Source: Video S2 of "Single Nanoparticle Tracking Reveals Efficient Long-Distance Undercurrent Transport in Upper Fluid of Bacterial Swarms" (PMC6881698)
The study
The authors spray gold nanorods (40 × 84 nm, PEG-coated to be electrically neutral so that they do not stick to cells) as an aerosol onto swarming colonies of wild-type Bacillus subtilis 3610 on wet agar, and follow single rods to study the thin layer of fluid around the cells.

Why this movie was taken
It shows the single-particle tracking of many nanorods in one field near the edge of the swarming monolayer, where cells are most active. Imaging is by inverted darkfield microscope with oblique illumination, a 20X objective and a colour camera. Bacteria appear dark; nanorods are seen by their scattered light. Small coloured marks overlaid on the image show tracked nanorod positions, and they build up into tracks; the paper does not say what the mark colours mean. Single panel, no printed clock. The tracking analysis uses steps of about 0.016 s, but the playback timing of this file is not stated. Scale bar given as 10 µm.

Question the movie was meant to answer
How do individual nanorods move in the fluid of a swarm, and how do their paths relate to the bacteria in the same field?

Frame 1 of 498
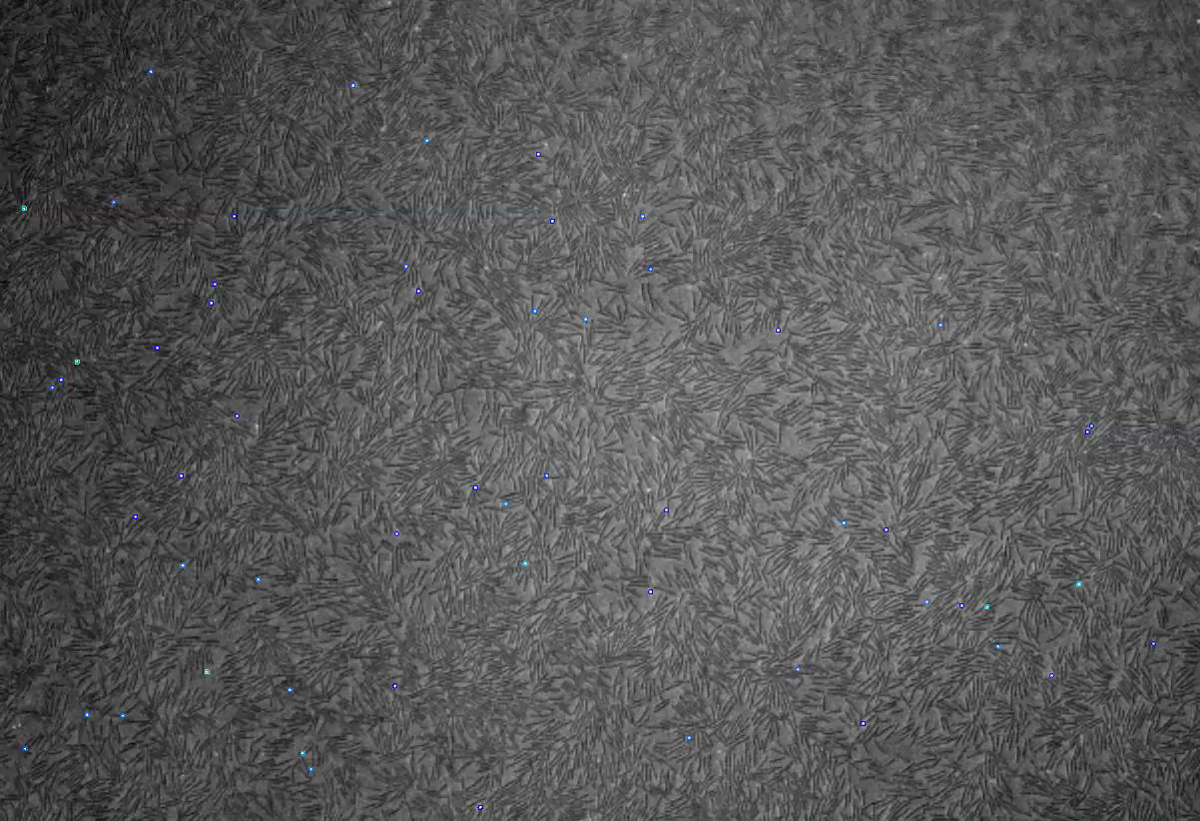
A wild-type *Bacillus subtilis* 3610 swarm is spread here as a dense monolayer close to its advancing edge. From other work, swarmers carry many rotating flagella, and the colony secretes surfactin, which lowers surface tension and helps hold a micrometre-thin fluid film on the agar. Each cell pushes through that film with its flagellar bundle and drags fluid along, so neighbours are coupled by flow as well as by collisions. Neither flagella nor fluid can be seen directly. The neutral PEG-coated nanorods, far smaller than a cell and not meant to stick, act as passive tracers: their paths should combine Brownian motion with whatever flow the cells generate.

At this moment the rod-shaped cells lie side by side in small rafts, each with a shared orientation that changes within a few cell lengths, as expected when crowded rods align by contact and probably also by flow. No single direction dominates the field. Small cell-free patches of film remain between rafts, so the layer is crowded but not jammed solid. About fifty marked nanorods are scattered singly through it, some in these gaps and others right beside cells. Tracks have not yet built up, so one frame cannot show whether cells or nanorods are moving.

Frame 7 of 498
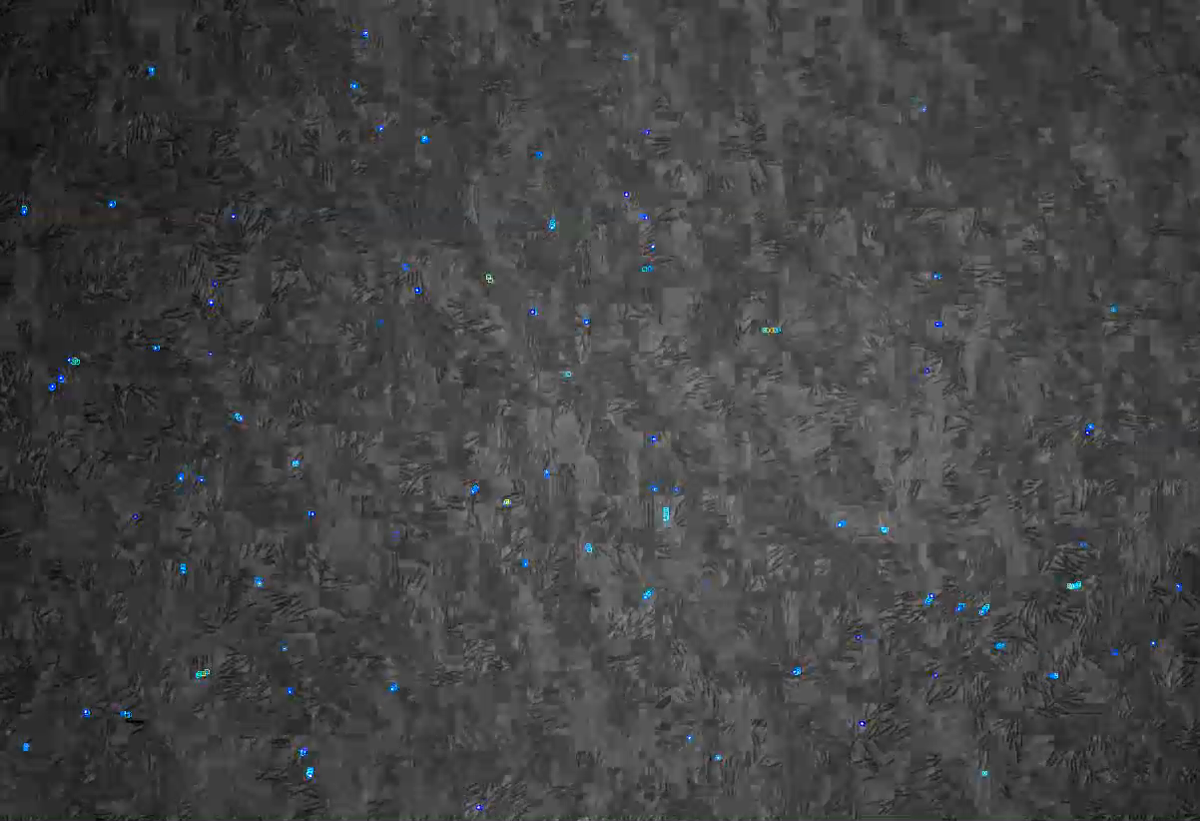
The swarm's fluid film is already carrying its nanorods unevenly, which suggests local stirring by cells rather than one current across the layer. Most marked rods have barely left their starting points, but a few have drawn short, nearly straight tracks, still less than about a cell length. Two in the central part of the field run roughly at right angles to each other, and a shared stage or film drift would not produce that. Successive steps in one direction are more persistent than free diffusion usually gives, so these rods are probably riding brief flows from nearby flagellar bundles or moving cell bodies. With so few steps, chance Brownian runs cannot be excluded.

More rods have been marked, probably because they entered the focal plane or became detectable. The cells have not dispersed: video compression has smeared them, so raft movement, and which cells lie beside the moving rods, cannot be judged here.

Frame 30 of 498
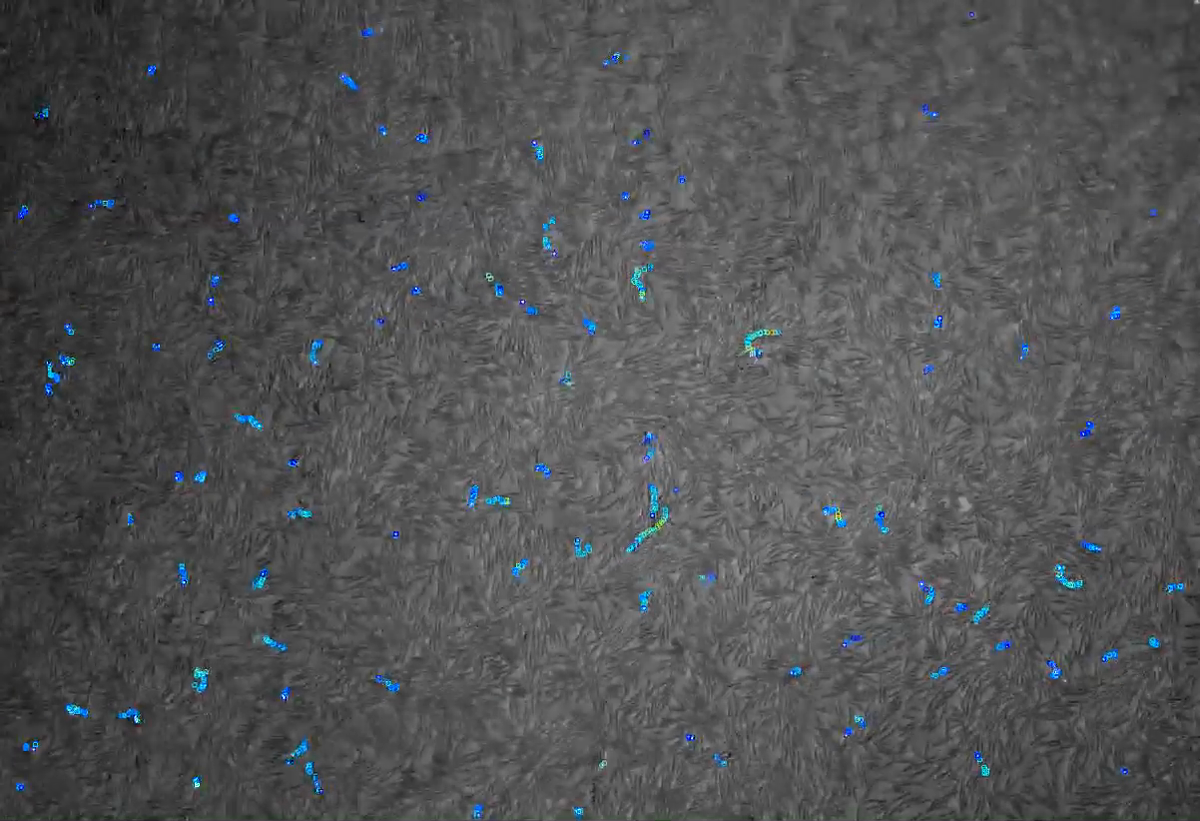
Swimming cells are probably stirring the film in short-lived, local flows that carry a nanorod a few cell lengths and then turn or fade. The central rod flagged earlier kept advancing for about two to three cell lengths, which makes a chance Brownian run less likely. It bent as it went and covered most of that distance early, then slowed, as if its jet or the raft driving it had moved on.

A neighbour a few rafts away travelled almost straight, then hooked back on itself in the opposite rotational sense. Opposite curvatures so close together argue against bulk drift and suggest small vortices or changing pushes from passing cells. Most other rods made only short, kinked paths within about a cell length, where diffusion may dominate.

The cells now resolve as a dense mosaic of rafts whose local alignment changes between frames, so they are rearranging. Whether the fast rods ride in fluid or beside a moving cell cannot be told here.

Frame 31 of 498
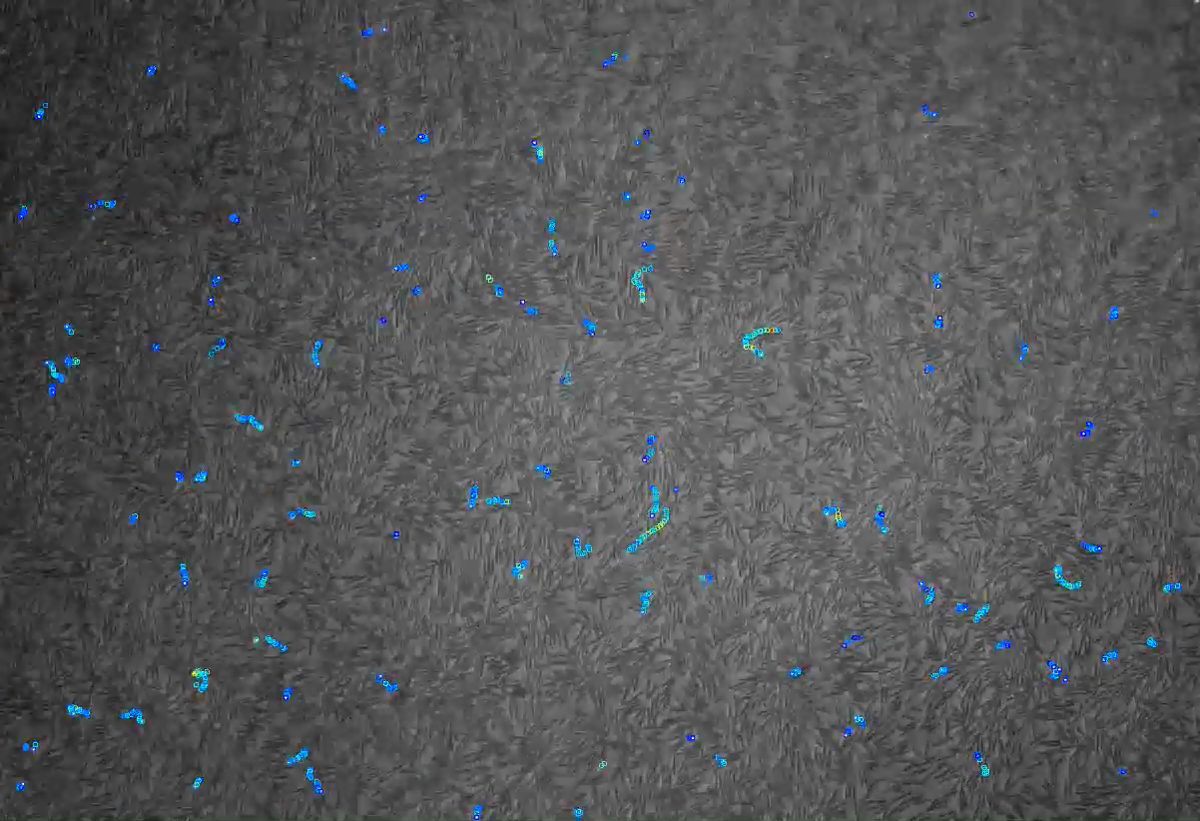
The swarm did not enter a visibly new state over this single step. Most nanorod tracks keep the same shape, and where marks were added they extend a path by less than about a cell length. The long central track is essentially unchanged, consistent with its flow having weakened, though one step cannot establish that. The neighbouring hooked track keeps its bend, so its turn remains the better evidence for local, changing flow.

The lack of any shared displacement among the rods again argues against the whole film sliding over the agar. Small, scattered steps fit Brownian motion plus weak stirring by nearby flagella, and the two cannot be separated here.

The cells remain a crowded mosaic of differently aligned rafts. Their texture sharpens across the whole field at once, which is a compression refresh, so the change over this step is not raft movement. The rafts do rearrange, however: in the unmarked companion movie of the same field, the cell pattern loses about half its resemblance to itself in four frames of this movie and most of it in about sixteen. The layer around the rods is therefore crowded but fluid.

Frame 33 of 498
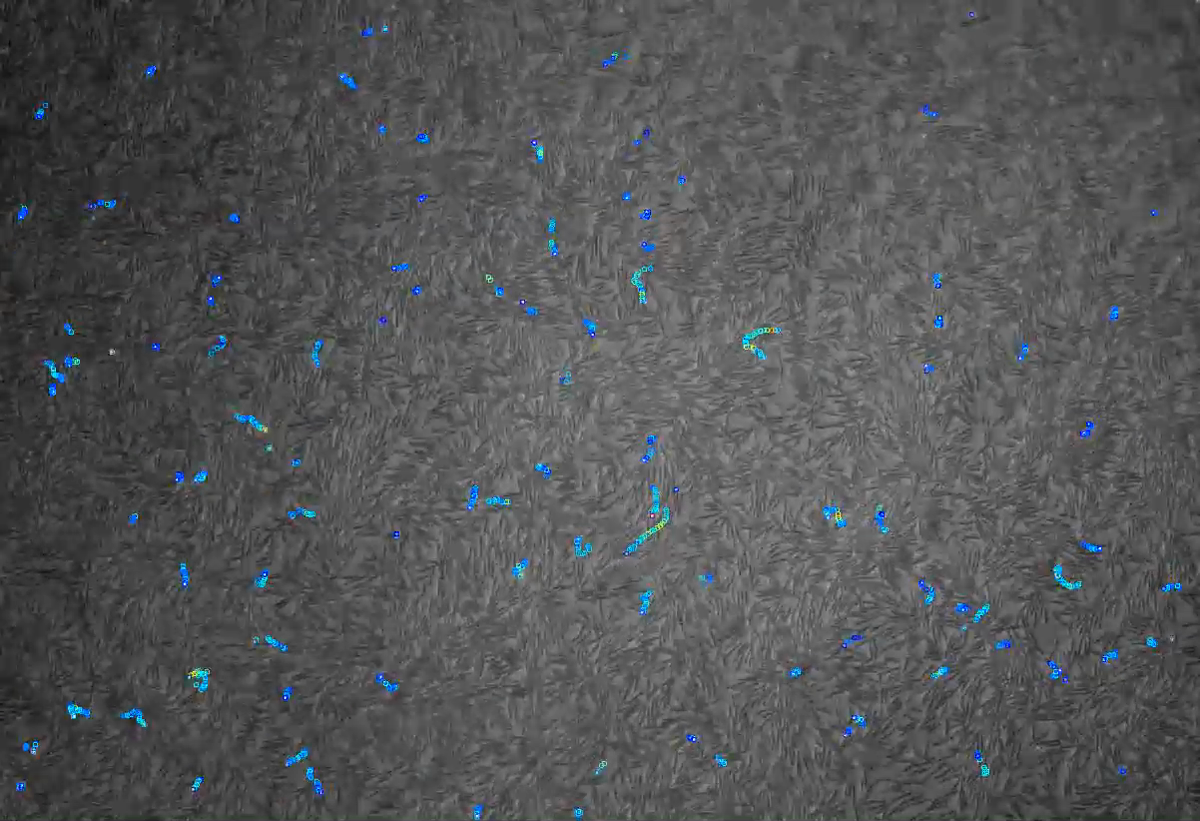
One nanorod has probably just been caught by a brief local flow while most of the film around it stays only weakly stirred. In the darker side of the monolayer, a rod whose short track was already heading one way adds another step at its tip, and a fresh mark then appears about a cell length further along roughly the same line. If both belong to the same rod, it sped up abruptly, as expected when a flagellar bundle or cell body passes close by. The isolated mark could instead be a second rod that has just entered focus.

Near the opposite margin, a recently detected rod also draws a short, fairly straight path, while the long central and hooked tracks barely advance. Fast transport therefore seems to start and stop at different places, which fits local stirring better than film-wide drift. The cells remain crowded in the same patchy alignment; the interval is too short and the compression too heavy to link either rod to a particular swimmer.

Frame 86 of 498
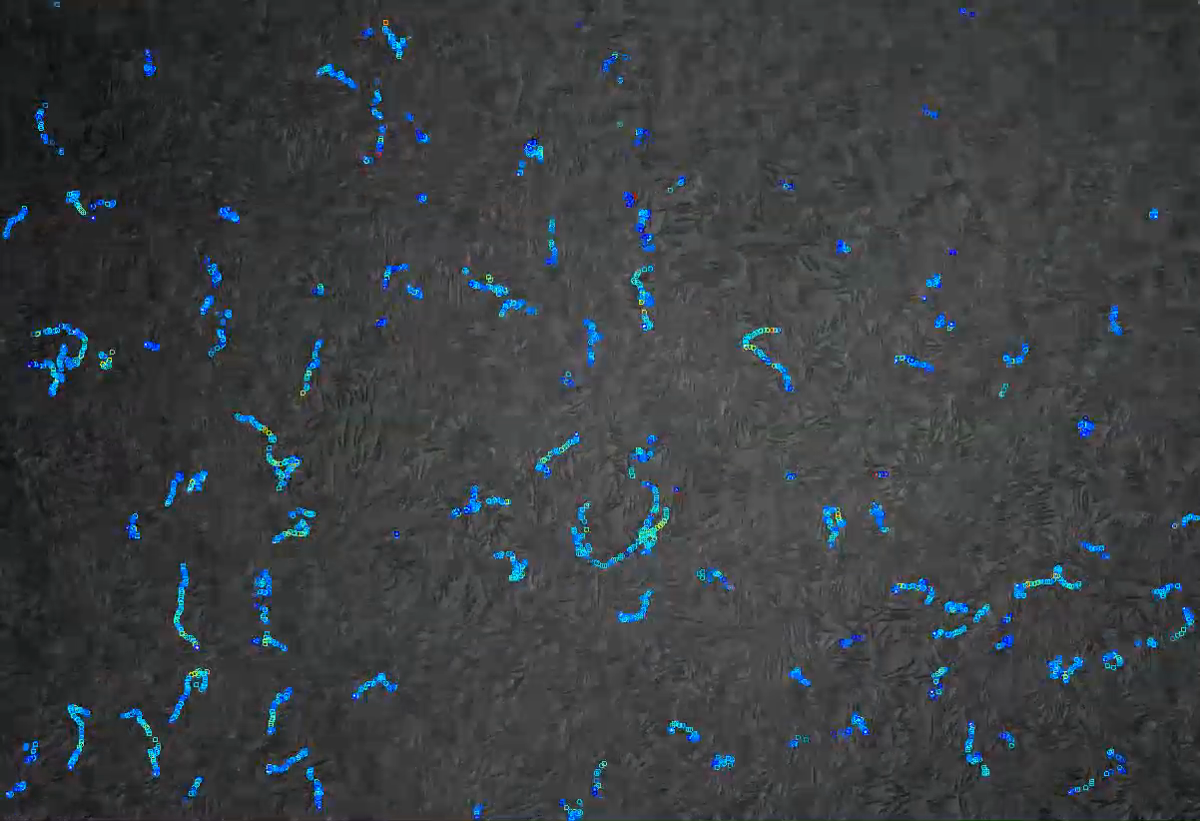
The swarm is probably driving coherent flow across several neighbouring rafts, on top of the brief local stirring seen earlier. On the darker side of the monolayer, several nanorods a few rafts apart lengthen their tracks in roughly the same heading. One runs nearly straight for three to four cell lengths, then bends. Elsewhere rods barely move, or travel crosswise or the opposite way, so whole-film drift remains unlikely.

In the centre, the long track advances round the bottom of a loop a few cell lengths wide, while two other rods mark its near side and far side. At least two of the three moved in the same rotational sense. That fits a small vortex, and in the unmarked companion movie of this field the cells around the loop also creep round it in that sense over this stretch, at roughly 0.2 pixel per frame, or about one cell length per hundred frames. Cells and rods therefore probably shared one slow rotation, although the marks were laid down at different times.

The abrupt jump suggested at frame 33 now looks doubtful: marks filled the gap later, and that rod then hooked and wandered locally. The cells are too blurred here to match any path to a single swimmer.

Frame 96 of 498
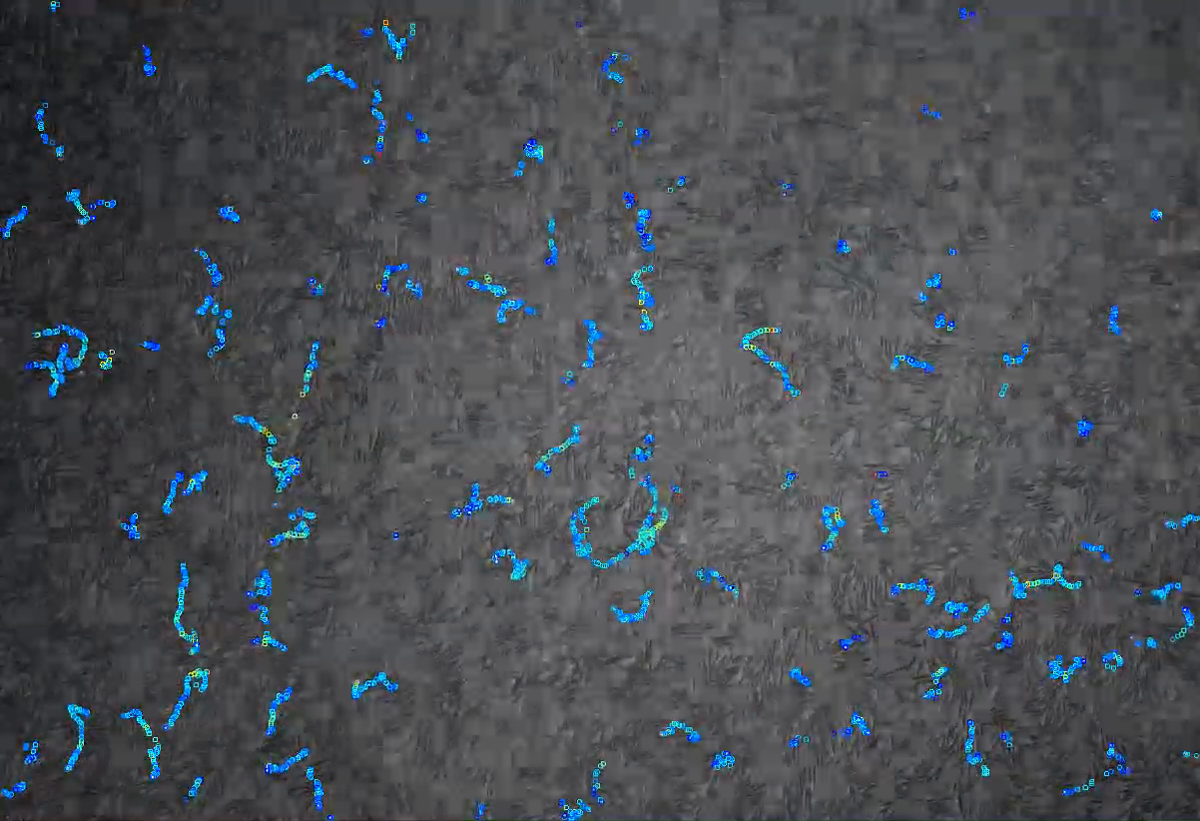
The swarm's film keeps turning nanorods along curved local paths, and the central loop is the clearest case. The rod at its leading end has carried on round and now bends inward, adding less than a cell length but in the same rotational sense. Just beyond the loop, a second rod also hooks its short path the same way round. This supports a small vortex, probably driven by neighbouring cells swimming collectively, though two paths cannot map a flow field.

Elsewhere, many rods shift by a fraction of a cell length. Several far apart edge toward the darker side of the monolayer, so a weak shared drift beneath the local stirring is harder to exclude than I said before. Other rods go the opposite way, and one near the edge of the view doubles back into a V.

A mark about a cell length ahead of one straight track could be a fast step or a second rod; the gap has not filled. The cell layer brightens and turns blocky through illumination or compression, so this does not show cells thinning out.

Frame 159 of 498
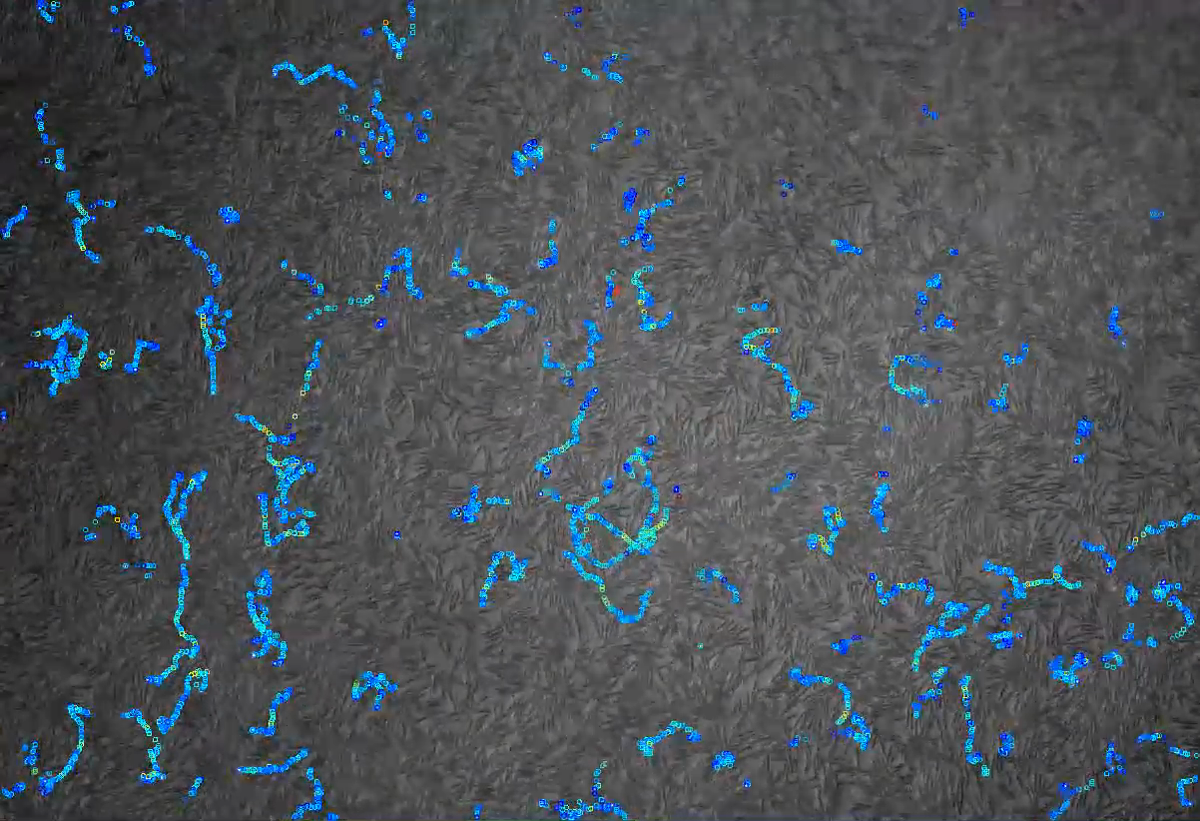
The swarm keeps stirring its film locally, and the rotation around the central loop probably continues while leaking rods across its middle. The rod just outside the loop kept turning the same way until its path met the rim, supporting shared rotation, and in the unmarked companion movie of this field the cells round the rim still circulate in that sense, about as fast as before. A nearly straight path nevertheless cut across the interior, which a steady vortex of fluid alone would not produce. A passing cell or raft, or diffusion, probably carried that rod inward, so the vortex is best read as a slow average rotation with irregular flow inside it.

On the darker side, a rod that had wandered back and forth ran about two cell lengths to meet the start of an older straight track, continuing its line. A neighbour lengthened with the same heading, perhaps because flow recurred there, yet other nearby rods went sideways or the opposite way, weakening the case for shared drift. Some marks barely changed; those rods may be in quiet film or have left focus.

The dense rafts are sharply visible again, so the layer remains crowded, but no path can be tied to a particular swimmer.

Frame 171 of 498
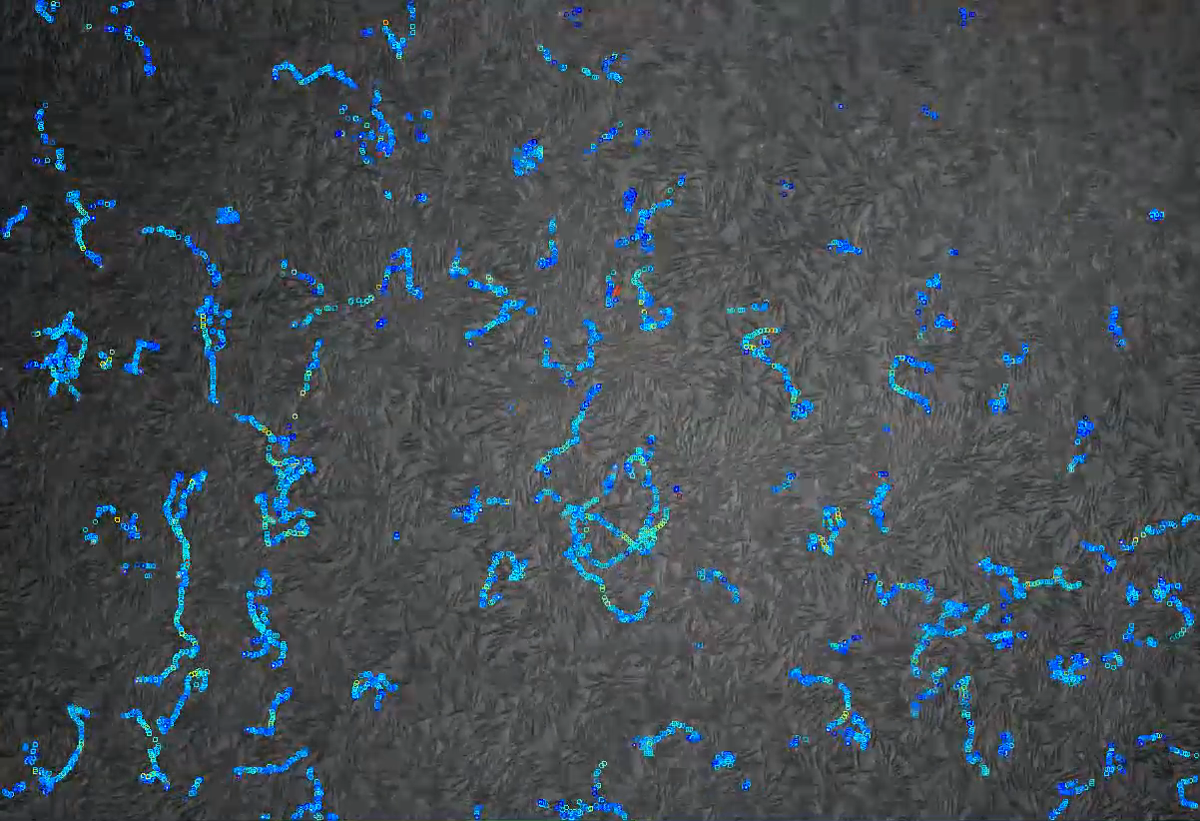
The swarm gives its nanorods only small, local displacements over this interval; no visible track makes a new multi-cell-length run. The central loop is almost unchanged, so there is no fresh evidence of rotation there. Its vortex may have faded, or the rods that traced it may have stopped or left focus, since old marks remain after a rod is gone.

Elsewhere, several track ends advance by about half a cell length. Some widely separated ones edge toward the darker side of the monolayer, so a weak shared drift is less easily dismissed than my last note implied. Other rods move across that heading, including one that lengthens the free arm of a U-shaped path, so local flow or diffusion must still contribute. A few compact clusters fill in without spreading, as expected for Brownian jiggling in quiet film, though weak attachment to the agar is possible.

The cells stay crowded in patchy rafts, and no swimmer can be matched to these steps.

